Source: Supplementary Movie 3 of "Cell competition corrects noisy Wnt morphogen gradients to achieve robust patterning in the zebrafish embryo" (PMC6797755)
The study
The authors examine Wnt/β-catenin signalling, which is graded along the head-to-tail axis of the early zebrafish embryo, and ask what happens when scattered single cells have a signalling level different from that of their neighbours.

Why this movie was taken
To follow such cells live. A heat-shock plasmid injected at the one-cell stage and switched on by 1 h at 37 °C from 4.3 hours post-fertilization (hpf) makes scattered cells express membrane GFP (green) together with β-catCA, a constitutively active β-catenin that turns on Wnt signalling. Membrane-tagged mKO2 (magenta) outlines cell membranes; overlap with green looks white. Left: 3D projection of the mosaic embryo, around 7 hpf. Right: magnified view of the white box. One image every 2 min, played at 15 frames/s; no clock is printed and the total duration is not stated. Scale bar 100 µm (the bar at right is unlabelled). A separate movie shows control cells with GFP alone.

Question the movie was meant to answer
How do the green β-catCA-expressing cells behave over time among their neighbours?

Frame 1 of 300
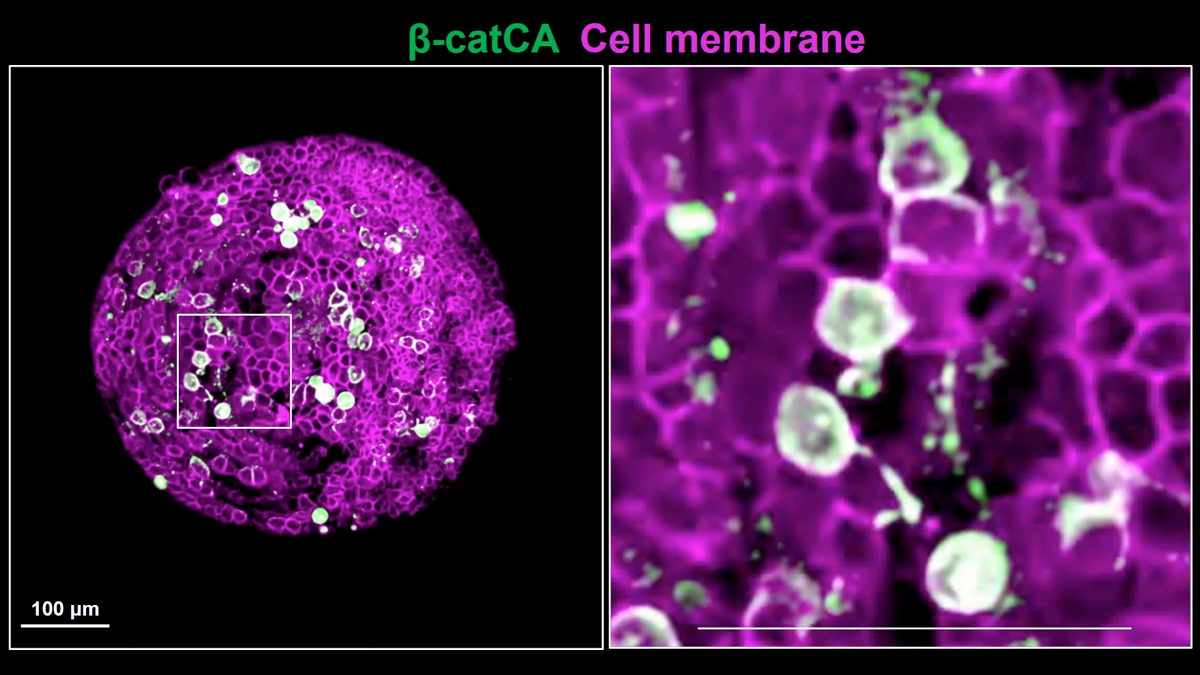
This is a zebrafish gastrula at about 7 hpf, a sheet of closely packed cells that divide and rearrange as the body axis forms. Wnt ligands from the blastoderm margin stabilise β-catenin, which enters nuclei and activates target genes, high in the prospective posterior and low toward the head. β-catenin also links cadherins to the cytoskeleton, so signalling and adhesion share a component. The heat shock has set β-catCA high in scattered cells wherever they sit, creating sharp local mismatches with their neighbours. The experiment asks whether such cells are tolerated, sorted, corrected or removed.

The mosaic is already established, and the expressing cells already differ among themselves. Membrane mKO2 shows most neighbours as polygons sharing continuous borders. Some GFP-marked cells still fit into this mosaic, but several in the magnified region are round and bright, suggesting reduced contact with neighbours; rounding before mitosis could look the same. One extends a thin, forked process, so it is probably still active. Small GFP-positive fragments lie between cells, and could be remains of cells that died before filming or pieces of protrusions. Membrane GFP reports expression, not Wnt activity or death, so one frame cannot decide; the later fate of intact cells will.

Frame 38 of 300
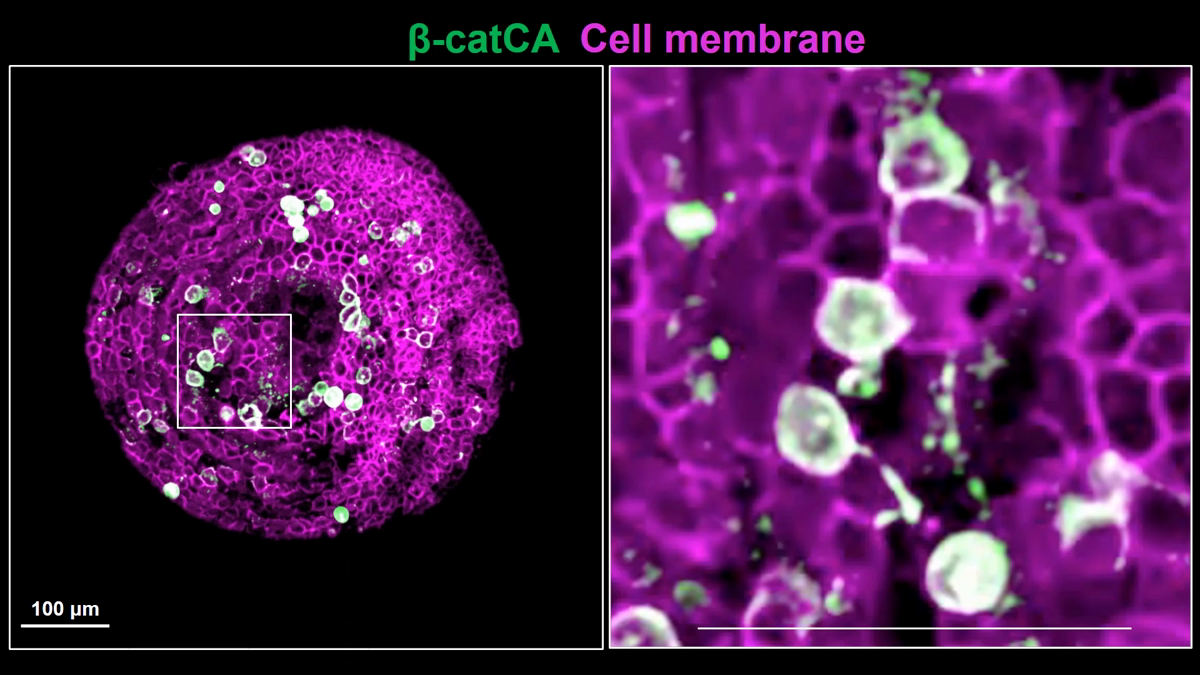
Individual β-catCA cells are now diverging in fate, and one is probably breaking up. In the whole embryo (the magnified view has not advanced), the irregular expressor at the lower edge of the boxed region swells within about 10 min into a bright, lumpy body with hollows, consistent with blebbing. Fine GFP-positive particles appear beside it over the same minutes and spread among nearby cells, then partly thin out. That timing supports fragmentation, although pinching-off itself is not resolved.

The round expressor beside it changes less than a dying cell should. Its outline narrows only slightly, from about 20 to 18 µm, while membrane GFP retreats from the edge and leaves an mKO2 rim around a GFP-rich core. It neither divides nor fragments in about 36 min, so mitotic rounding looks unlikely and death is unproven. Internalised membrane or early acidification, which quenches GFP more readily than mKO2, could explain the shift, but both are guesses.

Other expressing cells persist, including a rounded cluster and a chain still sharing borders, while unlabelled neighbours mostly keep their polygonal contacts. The response is therefore cell by cell and unsynchronised, perhaps reflecting β-catCA dose or local mismatch.

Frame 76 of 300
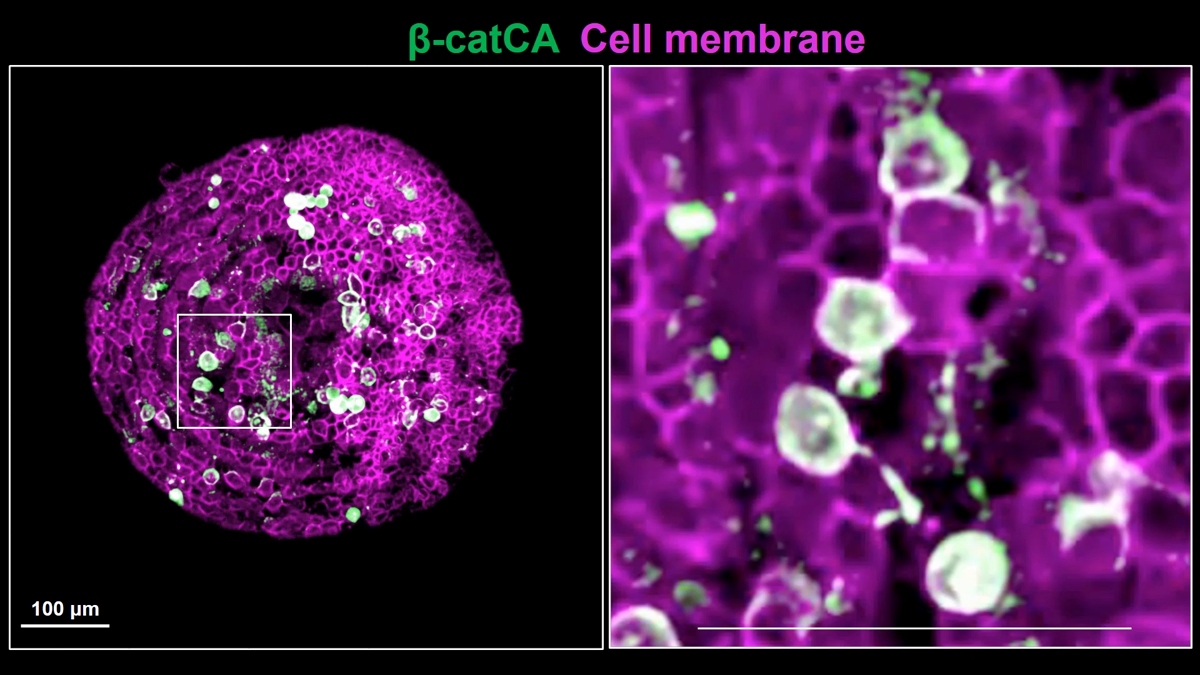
More β-catCA cells now turn granular, and debris builds up beyond the boxed region. The uppermost boxed cell loses its rim under a spreading granular GFP patch, without visible daughters, which suggests degeneration, probably apoptosis, though no caspase marker confirms it. Just above the box, an outlined expressor has a separate granular body beside it; only in the last few frames does granular GFP cover the ring. That could be a dying partner pressed against it, debris being taken up, or the two lying over each other in projection, so it is not clear evidence of a second cell compacting.

Fine GFP-positive particles near the box edge, facing the dark central region, first thin out and then roughly double late in the interval. Dying cells probably shed them. Their spread could reflect drift in interstitial fluid or handling by neighbours: the zebrafish surface epithelium engulfs apoptotic cells and also pushes them around with basal protrusions (PMC13522565), but neither is resolved here.

The two round boxed expressors keep their size, the mKO2-rimmed cell below them remains in place, and the rounded cluster and reshaping chain keep their outlines. The magnified view remains still.

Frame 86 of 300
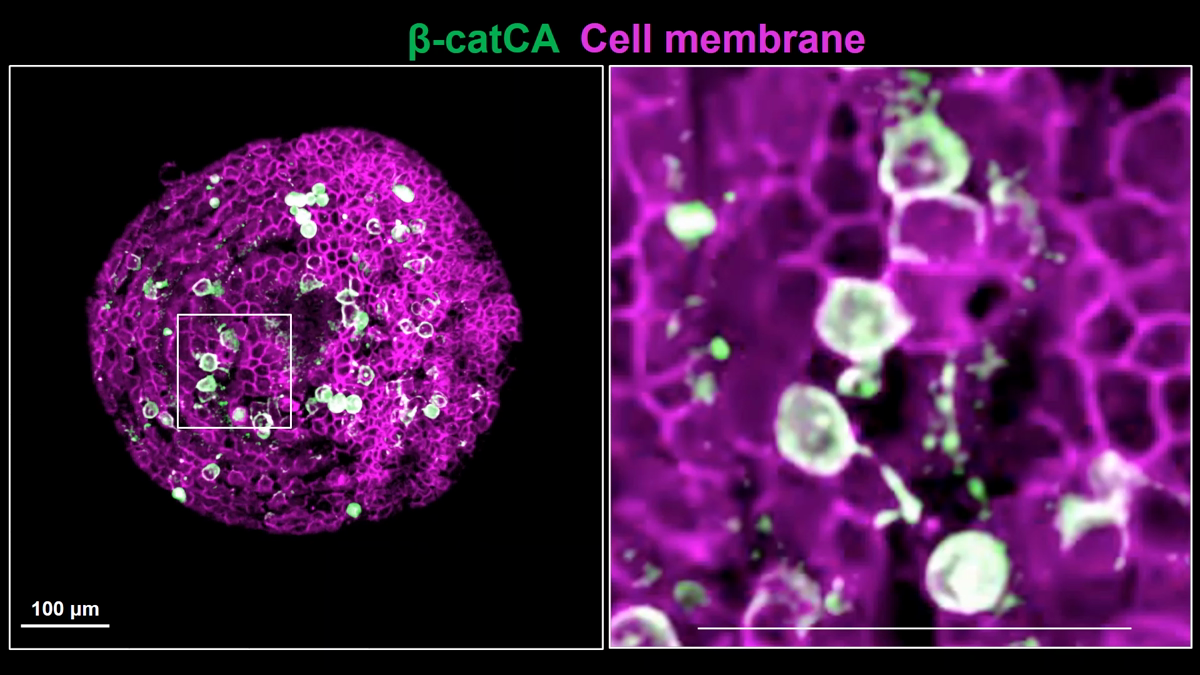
The debris around the β-catCA mosaic is now disappearing, while the expressors near it change only modestly. The fine GFP-positive particles between the box and the dark central region thin out steadily, to a little over half, so they were not simply accumulating. Neighbours may be engulfing them, with acidic phagosomes quenching GFP, but drift out of the imaged volume would look the same.

In the lower part of the box, the rounded cell with both markers narrows from about 19 to 16 µm, and its GFP gathers from a ring into a central body, brightening relative to mKO2. It has kept both markers throughout and gives no daughters. Slow collapse of a dying cell fits, but so does a live, rounded cell taking in membrane.

Another expressing cell, in the densely packed tissue far from the box, condenses from a diffuse patch into a bright, compact body. Beside the box, a compact mass bright in mKO2 but without obvious GFP, present since the start, now lies across the box edge. It could be an unlabelled rounded cell or a dying expressor whose GFP was quenched long ago. The rounded cluster and the chained cells persist, so change remains selective.

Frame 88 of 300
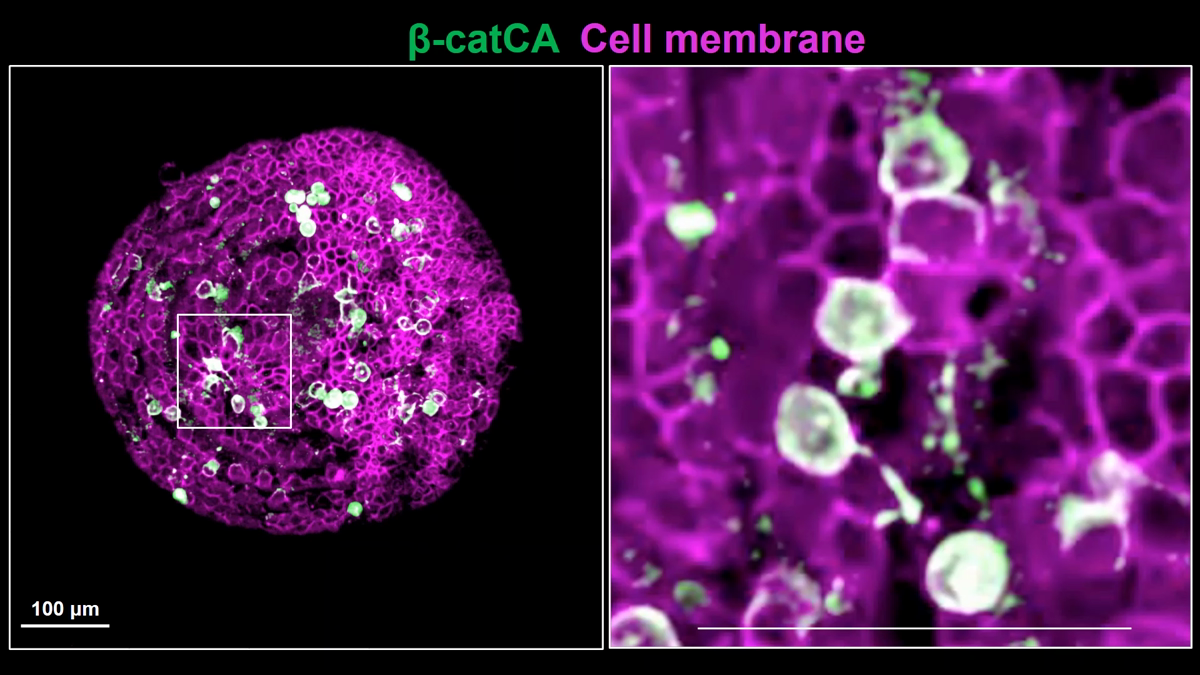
The tissue around the boxed β-catCA cells now contracts inward, and intact neighbours are probably doing much of the pulling. Until now these neighbours were compact polygons. Within one 2-min imaging step, several stretch into spokes pointing toward the GFP-marked cells, with the clearest fan on the side facing the dark central region. The upper rounded expressor becomes a bright, angular body with tapering processes, and the one below it loses its rounded shape, as if both were squeezed or tethered.

The pull reaches far beyond the spokes. Tissue 80–160 µm from the focus moves about 3–4 µm toward it in that step, and the movement fades with distance. Such a graded, inward flow is real contraction; a depth shift would not converge on a point. In zebrafish gastrula epithelium, neighbours of a laser-killed cell gather F-actin and myosin II within about 2 min and tighten a ring that expels it (PMC5665469). The speed fits, but actomyosin is unlabelled, no extrusion is visible, and contraction by the expressors themselves or closure of an unseen surface gap remains possible.

Near the mKO2-rimmed cell's last position there is now an oval cell with a clear membrane outline, probably that cell drawn toward the focus. The rounded cluster and chain keep their shapes, so deformation is local even though displacement is not.

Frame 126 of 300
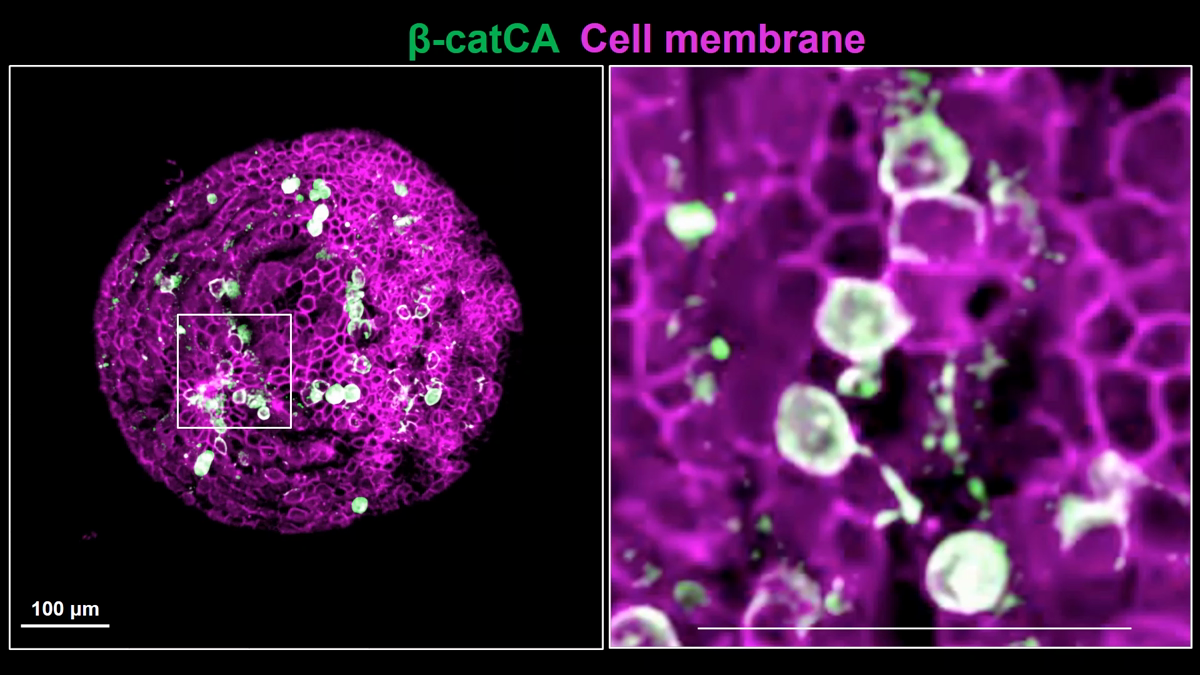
The boxed β-catCA group is now breaking up inside a contraction that comes in two bouts. The tapered expressors first draw into one intensely bright mass. This then loosens into smaller pieces, with the nearest neighbours becoming more polygonal. About 50 min of movie time does not pass between bouts: some 26 min after the first onset the tissue gathers again, now around a focus nearer the left flank. Expressors there move in, surrounding tissue 40–120 µm away shifts about 3–5 µm inward in a single 2-min step, and a rounded cell near the lower embryo edge moves toward the box. What remains is a bright knot with granular GFP-positive material and radially stretched neighbours. Repeated gathering at shifting foci fits pulsed actomyosin pulling, probably by neighbours around dying cells, better than one quick extrusion ring, but myosin is unlabelled and no cell is clearly expelled.

Beyond the dark central region, expressors that had kept open outlines turn into a granular column just as the second bout begins. They may be fragmenting too, but the whole region shifts at that moment, so overlap in projection could hide their rims. Fine debris near the box rises, then thins again; clearance and drift remain indistinguishable. The three-cell row persists, and the rounded cluster loosens without obvious fragmentation, so loss is still selective.

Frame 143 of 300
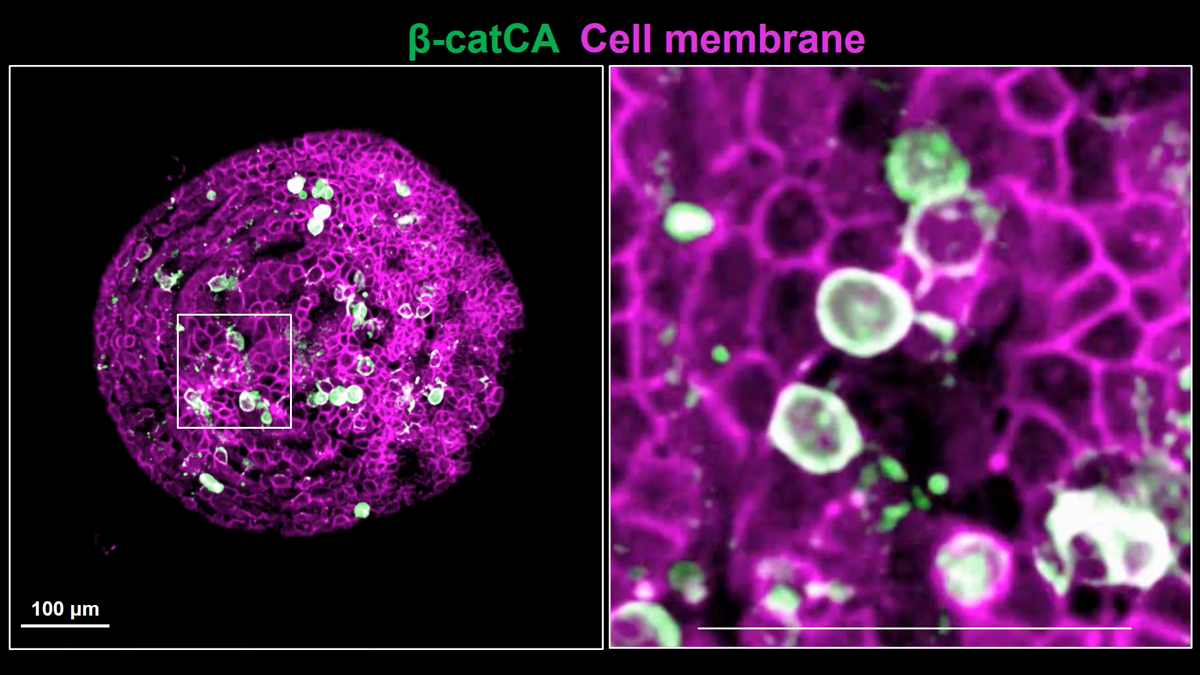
The magnified view, until now still, starts moving from its opening state and replays the early changes in these β-catCA cells, so this is not a new wave. The lowest round expressor narrows slightly and dims in GFP until mKO2 marks its rim, as described by frame 38. Beside it, the irregular cell swells into a bright, lobed body with hollows while fine GFP-positive particles appear around it. This strengthens the case for blebbing and apoptotic fragmentation and makes this cell a likely source of the debris.

Not all fragments need come from dying cells: the forked process gives way to separate beads while the cell it came from keeps a smooth outline. The uppermost expressor turns granular and loses its clear rim, yet two round expressors stay intact.

In the whole embryo, the bright knot loosens into scattered pieces and the neighbours regain polygonal outlines, so the second contraction also relaxes. Beyond the dark central region, partial rims reappear on the granular column of expressors, so part of their collapse was reversible or only apparent.

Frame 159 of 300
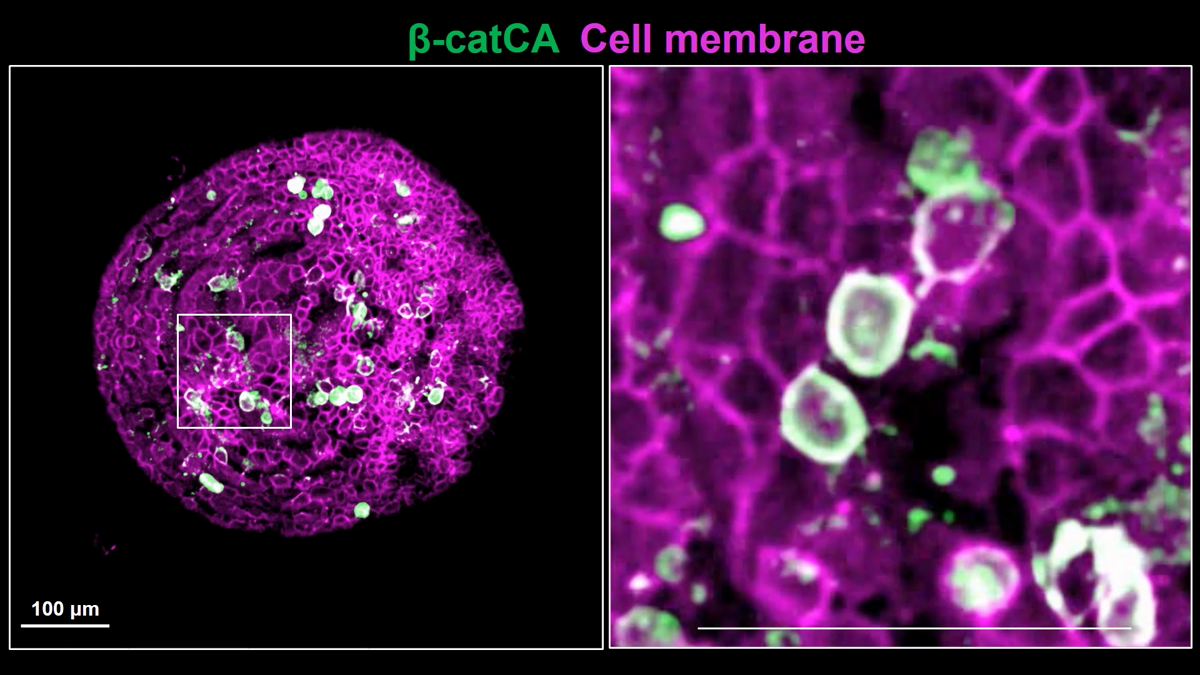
The β-catCA cells in the magnified view keep diverging: some fall apart while two round ones survive and come together. The gap between this pair narrows from about 10 to under 4 µm while each stays 21–23 µm across. Both keep continuous rims, so roundness alone does not mark a dying cell. Their approach could reflect active adhesion, since β-catenin also links cadherins, or simply tissue movement around them.

The uppermost expressor goes from a granular ball to a ragged patch, yet the cell touching it keeps its outline. The lobed cell's hollows open up, and fine GFP-positive material gathers around it, most clearly midway through, which supports it as a debris source.

Several beads below the pair vanish early, one after appearing strung from a live cell by a thin thread, so some were probably protrusion remnants. The cell rimmed by mKO2 holds its size and marker balance over these 16 min, so it is not collapsing further. Unlabelled neighbours mostly keep shared borders, and no extrusion is visible. The whole-embryo view is now still.

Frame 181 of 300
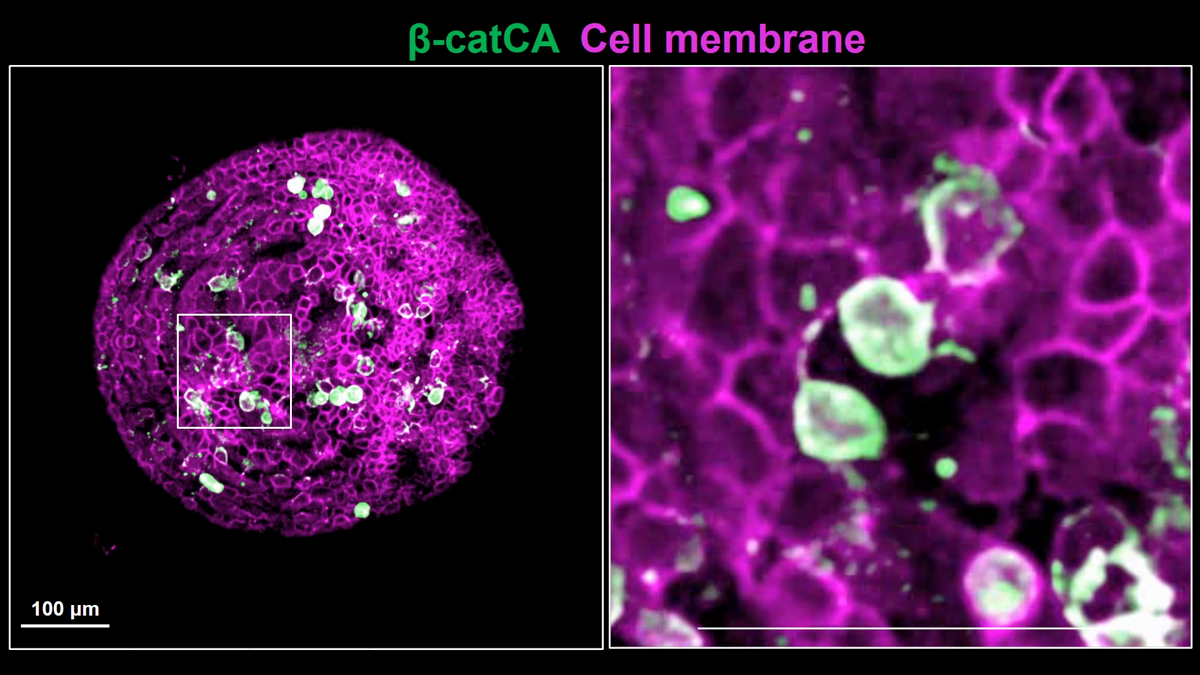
The β-catCA cells keep degenerating one after another, and cells that looked sound are now changing. The granular patch at the top thins to scraps. The expressor touching it, whose outline had held, then loses its continuous rim quite abruptly late in the interval and becomes ragged with GFP-positive granules. This could be its own death beginning, or debris from its partner clinging to or being taken up by it.

The round pair stays whole but does not stay together: the gap reopens, which weakens my suggestion of active adhesion. GFP fills in across both bodies, blurring the earlier hollow-ring look, and the lower cell becomes teardrop-shaped. Membrane internalisation or early shrinkage could do this, as could a shift in the projected depth, so I would not call them dying.

The lobed cell sheds a granular halo late on, strengthening it as a debris source. Most small beads below the pair disappear, though one persists. Unlabelled neighbours largely keep polygonal borders, so the damage remains concentrated in expressors.

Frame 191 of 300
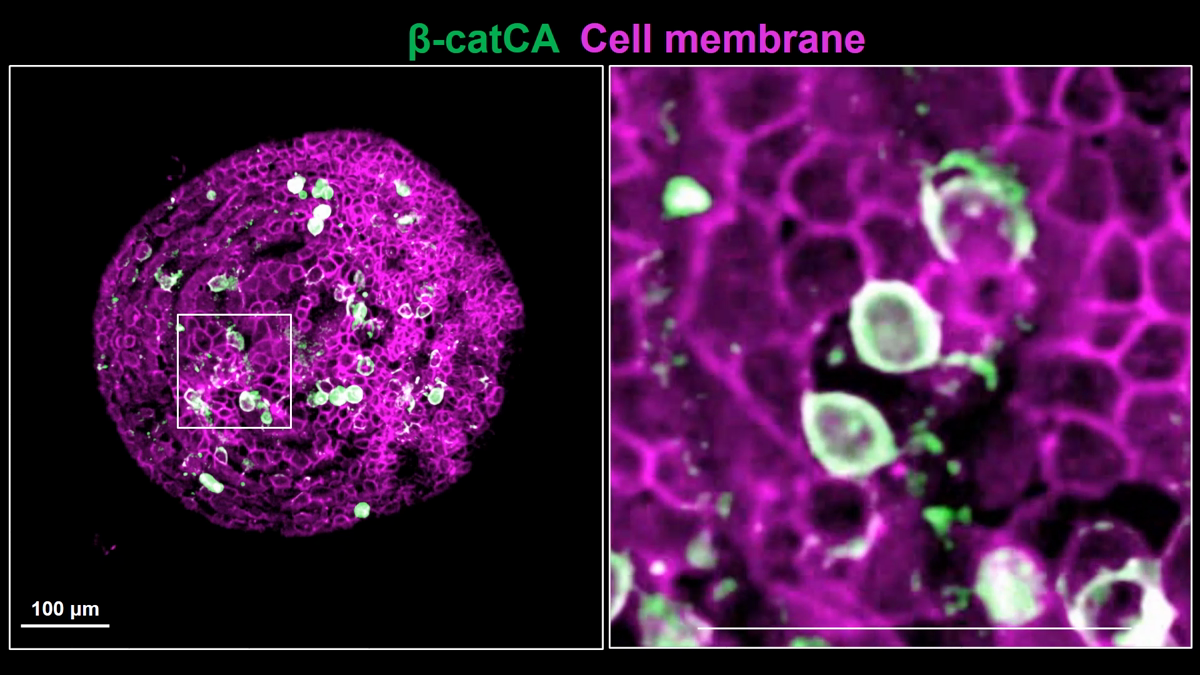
The two round β-catCA cells are still alive by shape and still remodelling their surfaces, while debris collects around them. Both regain a crisp, continuous membrane-GFP rim, so the filling-in I described was reversible, and early shrinkage or lasting membrane internalisation now looks unlikely; a depth shift may explain it, since neighbours' outlines sharpen too. The upper cell's process lengthens and turns beaded, and GFP-positive pieces appear in the dark gap beside the lower cell's pointed end, about midway through. Some may be pinched-off protrusions, but no pinching is visible.

The ragged upper expressor's GFP gathers into a cap over one side of a body filled with mKO2. This could be a dying cell's membrane collapsing, or remnants draped over a neighbour. Below the pair, granules give way to a partial rim along an unlabelled cell, which would fit contact before engulfment, though uptake is not seen.

The shrunken cell loses its mKO2 rim and becomes GFP-rich and granular, which argues against steady acid quenching of its GFP.

